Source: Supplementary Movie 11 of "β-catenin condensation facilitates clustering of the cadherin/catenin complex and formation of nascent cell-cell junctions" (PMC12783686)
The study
Β-catenin is a core part of the cadherin adhesion complex and has disordered N- and C-terminal regions. The authors use purified proteins and cultured cells to ask whether these regions affect how the complex is organised and how cells form junctions, comparing wild-type β-catenin with versions mutated in these regions.

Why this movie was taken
It is the wild-type reference for movies of the mutants. MDCK (dog kidney epithelial) cells lacking their own β-catenin were given back wild-type β-catenin fused to the red fluorescent protein mScarlet (label: mSc-b-catenin Wt). Cells were seeded sparsely as single cells on collagen-coated glass, left to attach and spread, and filmed live by spinning-disc confocal microscopy as they met neighbours. Single panel; the one channel is shown in the Fire colour scale (dark blue/purple = low signal, yellow/white = high). The printed clock is hours:minutes:seconds since initial contact, from 00:00:00 to 02:09:00, about 3 min per frame. Scale bar 10 µm.

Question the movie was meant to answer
Where is β-catenin, and how does its distribution change over time, when two single cells come into contact?

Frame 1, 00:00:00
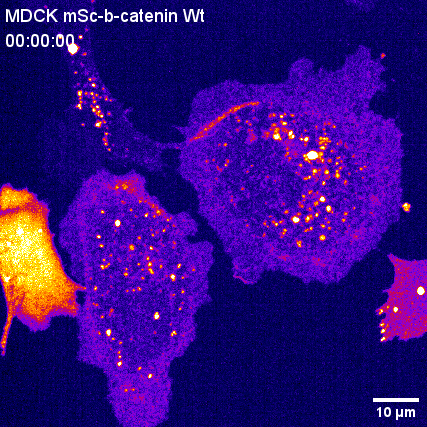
These MDCK cells have only the β-catenin they were given back, mSc-β-catenin. In adherens junctions, E-cadherins from neighbouring cells bind each other outside the cells, while β-catenin holds the cadherin tail and recruits α-catenin, which links to actin. Plakoglobin can take the same place on the tail [PMC3312339], so some unlabelled junctions are possible. Unbound β-catenin also exists in the cytoplasm, where in most cells it is normally degraded. The experiment asks how wild-type β-catenin redistributes from these pools as isolated cells meet, setting the standard for the tail mutants.

At the clock's zero, the cells are spread with broad lamellae, and most β-catenin is not at borders. It forms a diffuse haze plus many bright puncta, clustered in the interior of the largest cell; these are probably cadherin-carrying endocytic or secretory vesicles, though protein aggregates are possible. Expression differs widely: one neighbour of the lower cell is far brighter than it, so brightness should be compared within cells.

Contact is only starting. The two large central cells remain separated by a narrow gap. The bright cell touches the lower cell with a narrow protrusion. The faint cell's very dim lamella already lies against the lower cell's upper margin and reaches the largest cell by a thin process; neither contact has a clear β-catenin line. One enriched arc crosses the side of the largest cell nearest that process; it could be an overlapping contact, a membrane fold or an actin-associated structure.

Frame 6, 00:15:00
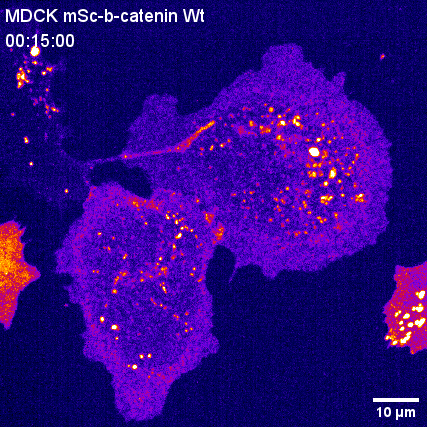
The two large cells have joined, and β-catenin is starting to concentrate where they meet. Their lamellae touch only at a small point by 3–6 minutes and merge over a broader front by 9, yet clear enrichment appears only around 12–15 minutes, as a few separate patches toward the lower end of the contact, close to where the membranes joined at 6 minutes. Membrane meeting therefore precedes visible accumulation by about 6–9 minutes, as expected if cadherins first bind across the contact and then cluster with their catenins. The patches could come from diffusing surface complexes or vesicle delivery; overlapping lamellae might add some signal, but would not easily explain such discrete spots.

The enriched arc now looks like a contact with the faint cell: it runs into that cell's process, which stretches into a straight strand as the cell body withdraws, so it probably bears tension. The same faint cell keeps its lamella against the lower cell's upper margin, with only slight β-catenin enrichment along the border. In contrast, the bright cell pulls away from the lower cell, leaving thin retraction fibres at 9 minutes and separating by 12, so early touching does not guarantee a stable junction.

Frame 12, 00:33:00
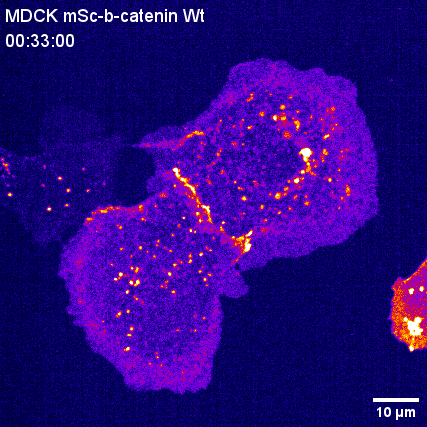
The two large cells have turned their scattered patches into a nearly continuous junction while the contact itself lengthens, from about 12 µm at 18 minutes to about 22 µm at 33. β-catenin lines much of the contact by 18 minutes; the middle of the band brightens until 24–27 and narrows by 30, as expected if cadherin–catenin complexes cluster and become trapped by binding across the border and to actin. The middle then begins to dim, so at 33 minutes the brightest accumulations sit at the two ends with a weaker stretch between. In other MDCK pairs E-cadherin also gathers at the edges of a growing contact, where myosin II drives its expansion [PMC6756789]; here, small lamellae push out beyond the lower end by 30–33 minutes. Interior puncta persist and the haze is not obviously depleted, so the source of the junctional protein remains open.

The strand to the faint cell shortens to about half its length or less and thins, mainly because the faint cell's lamella spreads back toward the largest cell. Along the faint cell's contact with the lower cell, the lower cell's margin gains a β-catenin arc from about 24 minutes. This is probably a junction strengthening there, although part of the arc borders open space and may follow edge actin.

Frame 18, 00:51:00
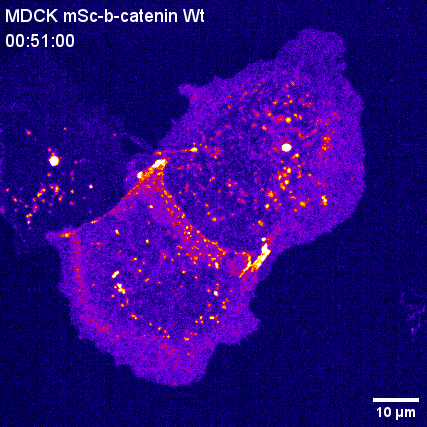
The two large cells keep widening their contact, from about 22 to 31 µm, while its middle loosens and β-catenin concentrates at the ends. From 36–39 minutes the central line dims and a hazy, punctate strip rises beside it inside the lower cell, with rounded lobes reaching further in at 39 and 48 minutes; the border bows toward the lower cell. A thin dotted line survives on the largest cell's side. This is probably the largest cell's lamella overlapping its neighbour with fewer clustered complexes; part of the dimming may simply be the same β-catenin spread over a longer border, and a border tilting out of the focal plane could contribute. The narrow band at 30 minutes was therefore not a settled junction.

The lower-end plaque roughly triples in area by 45–48 minutes and grows into streaks running across the contact and along the cells' shared free edge, the pattern expected if actin cables of both cells pull on it. Actin is unlabelled, so tension is inferred.

The faint cell advances until, by 51 minutes, it has largely closed the gap beside the upper end, making a probable three-cell meeting point. The lower cell's margin facing it straightens, with β-catenin brightest at its ends, supporting a real contact. Interior puncta persist. Separately, the bright cell to the right, touching neither, retracts by 48–51 minutes, leaving membrane remnants.

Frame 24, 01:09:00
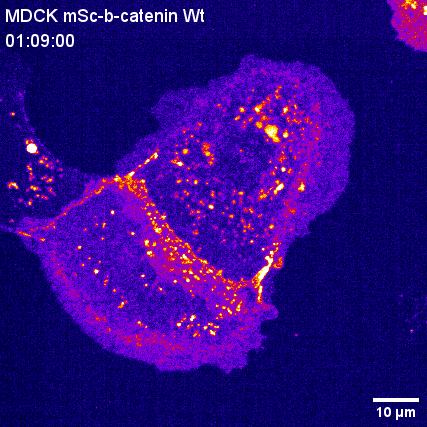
The two large cells keep a wide, mobile contact instead of tightening it into a single line, which strengthens the earlier reading of overlapping membranes. The contact has reached about 36 µm. A sheet of raised signal with a distinct edge reaches into the lower cell at 60 minutes, shrinks at 63, broadens to a rounded lobe at 66 and narrows again by 69, while a thin dotted β-catenin line persists on the largest cell's side. This is probably the largest cell's lamella sliding over or under its neighbour. β-catenin puncta accumulate in this zone; they could be small adhesion clusters between the stacked membranes or vesicles exchanging cadherin. In endothelial cells, lamellipodia that overlap a neighbour form VE-cadherin plaques, which cluster into the junction as the lamellipodium retracts [PMC5738342].

The lower-end plaque stays bright and elongated, whereas the upper one becomes smaller and more dispersed, with a strand extending along the largest cell's margin.

The faint cell now has a clear junction with the lower cell, a thin, nearly continuous β-catenin line from about 63 minutes. Its free edge withdraws into a smooth concave arc, yet the contact holds and both shift together, suggesting that it bears load.

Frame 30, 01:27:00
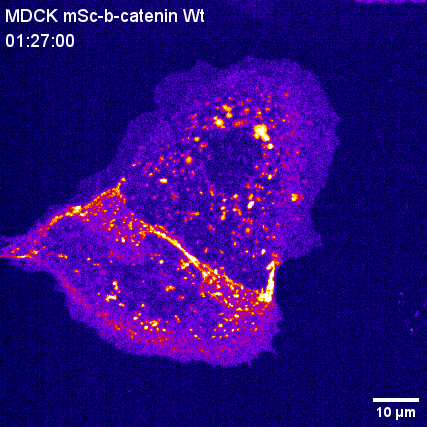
The two large cells are now compacting the middle of their contact, so the broad overlap was a passing state there, not a lasting alternative to a tight junction. At 78 minutes the middle is still a punctate strip about 4 µm wide, with lobes of raised signal on both sides of it; by 84–87 minutes β-catenin there forms a sharp, continuous line little more than 1 µm wide and brighter than before. Both ends keep wide, punctate zones, and near the upper end a broad lobe still spreads into the lower cell at 84. Probably the overlapping lamella withdraws from the middle and small cadherin–catenin clusters merge along the border as actin there contracts; a border turning upright could also sharpen the line. An earlier line loosened, so this one may too.

The contact stops lengthening at about 40 µm, close to the 40–45 µm at which other MDCK pairs level off [PMC6756789]. The plaque at the lower free edge persists throughout as a compact, bright streak, consistent with a stable actin anchor.

The faint cell's body leaves the view after about 81 minutes, yet β-catenin thickens along the lower cell's upper margin, and the lower cell's far corner is drawn into a taper, probably under pull. A strip of the largest cell's lamella runs just outside this margin, so that cell is probably taking over part of the contact. The side strand breaks from the meeting point and fades.

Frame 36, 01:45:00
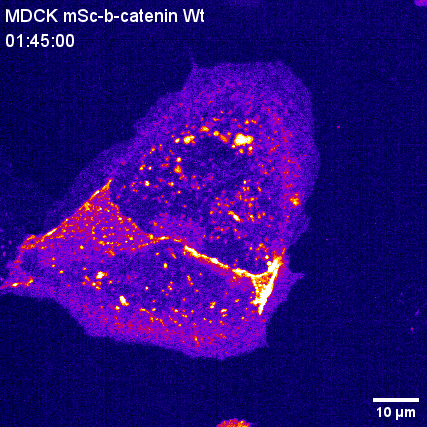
The two large cells extend the compact junction toward its lower end, and this time the β-catenin line survives as the border moves, unlike the earlier one. Its middle dims from its 87–90 minute peak while the lower part brightens, so β-catenin is now weighted toward that end. Probing toward the largest cell becomes prominent. From 90–93 minutes, faint lobes rise on that cell's side of the line, probably the lower cell's lamella sliding over or under it, and another appears by 105. Near the lower end the old overlap inside the lower cell shrinks, while a punctate mesh forms on the opposite side by 96–99 minutes. A spur at 102 minutes is gone by 105, when a bright line reaches the corner. Probably withdrawing lamellae leave cadherin–catenin clusters to merge along the border as actin contracts.

The lower anchor persists but is not static: its dense area roughly doubles, and its streak becomes one side of a bright triangular frame, with a small lamella spreading beyond. This probably reflects remodelled actin attachment. The upper end remains a broad, punctate overlap edged by an increasingly straight β-catenin line, with a lobe spreading from it into the lower cell at 102 minutes, so compaction is still local.

A faint lamella reappears beside the lower cell's taper from 102–105 minutes, probably the faint cell returning.

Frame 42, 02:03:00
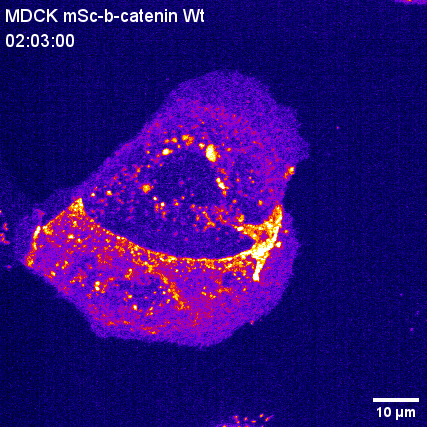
The two large cells carry a continuous junction from end to end, then rapidly swing it the other way without losing it. By 111–114 minutes β-catenin runs the full length of the contact, bulging into the largest cell, with overlap signal on that side. Between 114 and 117 the part nearer the meeting point with the faint cell drops toward the lower cell, and by 120 most of the line is a smooth arc bowed into it, the middle having moved about 6–7 µm in 6 minutes. Such speed suggests an imbalance of contractile or protrusive force between the cells, with the junction holding; a change in which membrane edge dominates the focal plane could exaggerate it.

Overlap switches sides too. A brief β-catenin-rich patch near the lower end compacts into a dense corner by 123 minutes, while from 120 haze and puncta spread through the lower cell, probably from the largest cell's lamella sliding over or under it. The interior of the largest cell shows no comparable rise, which argues against simple refocusing. The pair's footprint is also shrinking, by about a tenth since 114 minutes, so a thickening lower cell could contribute. Compaction is therefore reversible.

The lower cell's far taper retracts by 108 minutes, so that tether probably released. Its blunted margin now carries a β-catenin arc against the faint cell, whose lamella and puncta are back at that end.

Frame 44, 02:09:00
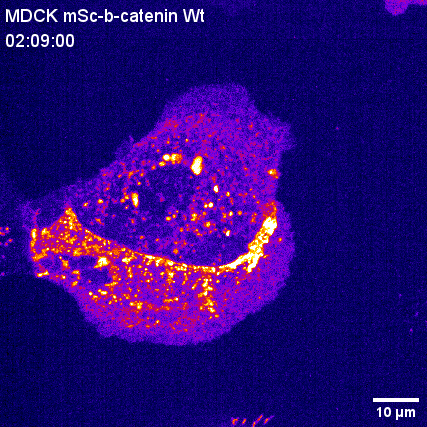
The two large cells end the movie joined by a continuous junction, now most strongly reinforced at its lower free end. The β-catenin branch reaching into the largest cell from that corner is gone by 126 minutes, the spur into the lower cell shortens, and a thick, dense band along the contact remains. Probably small overlaps withdrew and their cadherin–catenin clusters gathered at this anchor.

The pair contracts: its footprint falls by about another tenth in 6 minutes, as the largest cell pulls in its outer lamella and shifts its interior toward the lower cell. The border keeps its bow, as expected if the junction withstands contraction.

In the lower cell, a hazy β-catenin patch at 126 minutes resolves into a column of puncta by 129, and gaps open near the upper end, suggesting the overlap is breaking up into clusters. The lower cell's end margin still carries β-catenin against the faint cell.

Over two hours, wild-type β-catenin has gone from scattered patches to a continuous but still mobile junction, while the contact has more than tripled in length. Interior puncta persist, so its source remains unresolved.

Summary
MDCK cells join through E-cadherins that bind across the contact. Inside each cell, β-catenin holds the cadherin tail and recruits α-catenin, which links to actin. At zero, wild-type β-catenin is mostly haze and interior puncta. The two large cells touch at a point by 3–6 minutes and broadly by 9; β-catenin patches appear at 12–15 near that first touch, and a nearly continuous band forms, brightest in its middle at 24–27. The contact lengthens from about 12 µm at 18 minutes to about 40 µm by 84, then stays near that length. Meanwhile the band loosens: from 36–39 minutes its middle dims beside a widening punctate zone, probably overlapping lamellae, while β-catenin concentrates at the ends. The middle compacts again by 84–87 minutes, the line reaches the lower end by 105, and it spans the contact by 111–114. The junction then swings toward the lower cell without breaking, the pair's footprint shrinks by about a fifth between 114 and 129 minutes, and the border ends continuous, with punctate overlap beside it and its densest band at the lower free end. Probably, cadherin clustering and actin pulling compact the junction while protruding lamellae reopen it; neither cadherin nor actin is labelled.

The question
When two cells meet, wild-type β-catenin moves from no enrichment where the two large cells face each other (00:00:00) to scattered patches (00:15:00), then a band strongest at its ends (00:33:00). It later spreads into a broad punctate zone beside a thin line (01:09:00), partly recompacts (01:45:00), and ends as a continuous curved junction with a dense lower end (02:09:00). Interior puncta persist throughout. The movie answers where β-catenin is and how its distribution changes clearly for this one pair. As a general rule it answers only partly, because a third cell takes part and expression varies; the second wild-type movie (Supplementary Movie 15) also shows patches by about 15 minutes, a line by about 30 and later punctate overlaps. It cannot show where junctional β-catenin comes from, or whether its tails matter; that needs comparison with many mutant pairs.

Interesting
1. The punctate overlap lies mainly in the lower cell (36–84 minutes), appears on the largest cell's side (briefly at 78, then 90–117), then spreads through the lower cell (from 120). The cells may take turns extending lamellae across each other, seeding cadherin clusters, as endothelial cells do with VE-cadherin [PMC5738342]. Moderately sure; tilted membrane and, late on, cell contraction could contribute. Test with differently coloured membranes in each cell and z-stacks, with and without Arp2/3 inhibition.

2. The plaque at the lower free edge outlasts the remodelling of the middle and grows in two steps, roughly tripling by 45–48 minutes, holding until about 84, then growing again. This suggests an actin anchor that stabilises the contact. Fairly sure it persists and grows, less sure it bears load. Test by imaging actin and vinculin, cutting it with a laser, and measuring β-catenin turnover there by FRAP.

3. The faint cell lies against the lower cell from the start, yet its border gains an arc only from about 24 minutes and a clear line from about 63, so little β-catenin may suffice but slowly. Tentative: much of the signal could be the lower cell's, and while the faint cell is out of view (about 84–99 minutes) the largest cell's lamella probably holds part of this margin. Test by pairing differently coloured cells with graded expression.

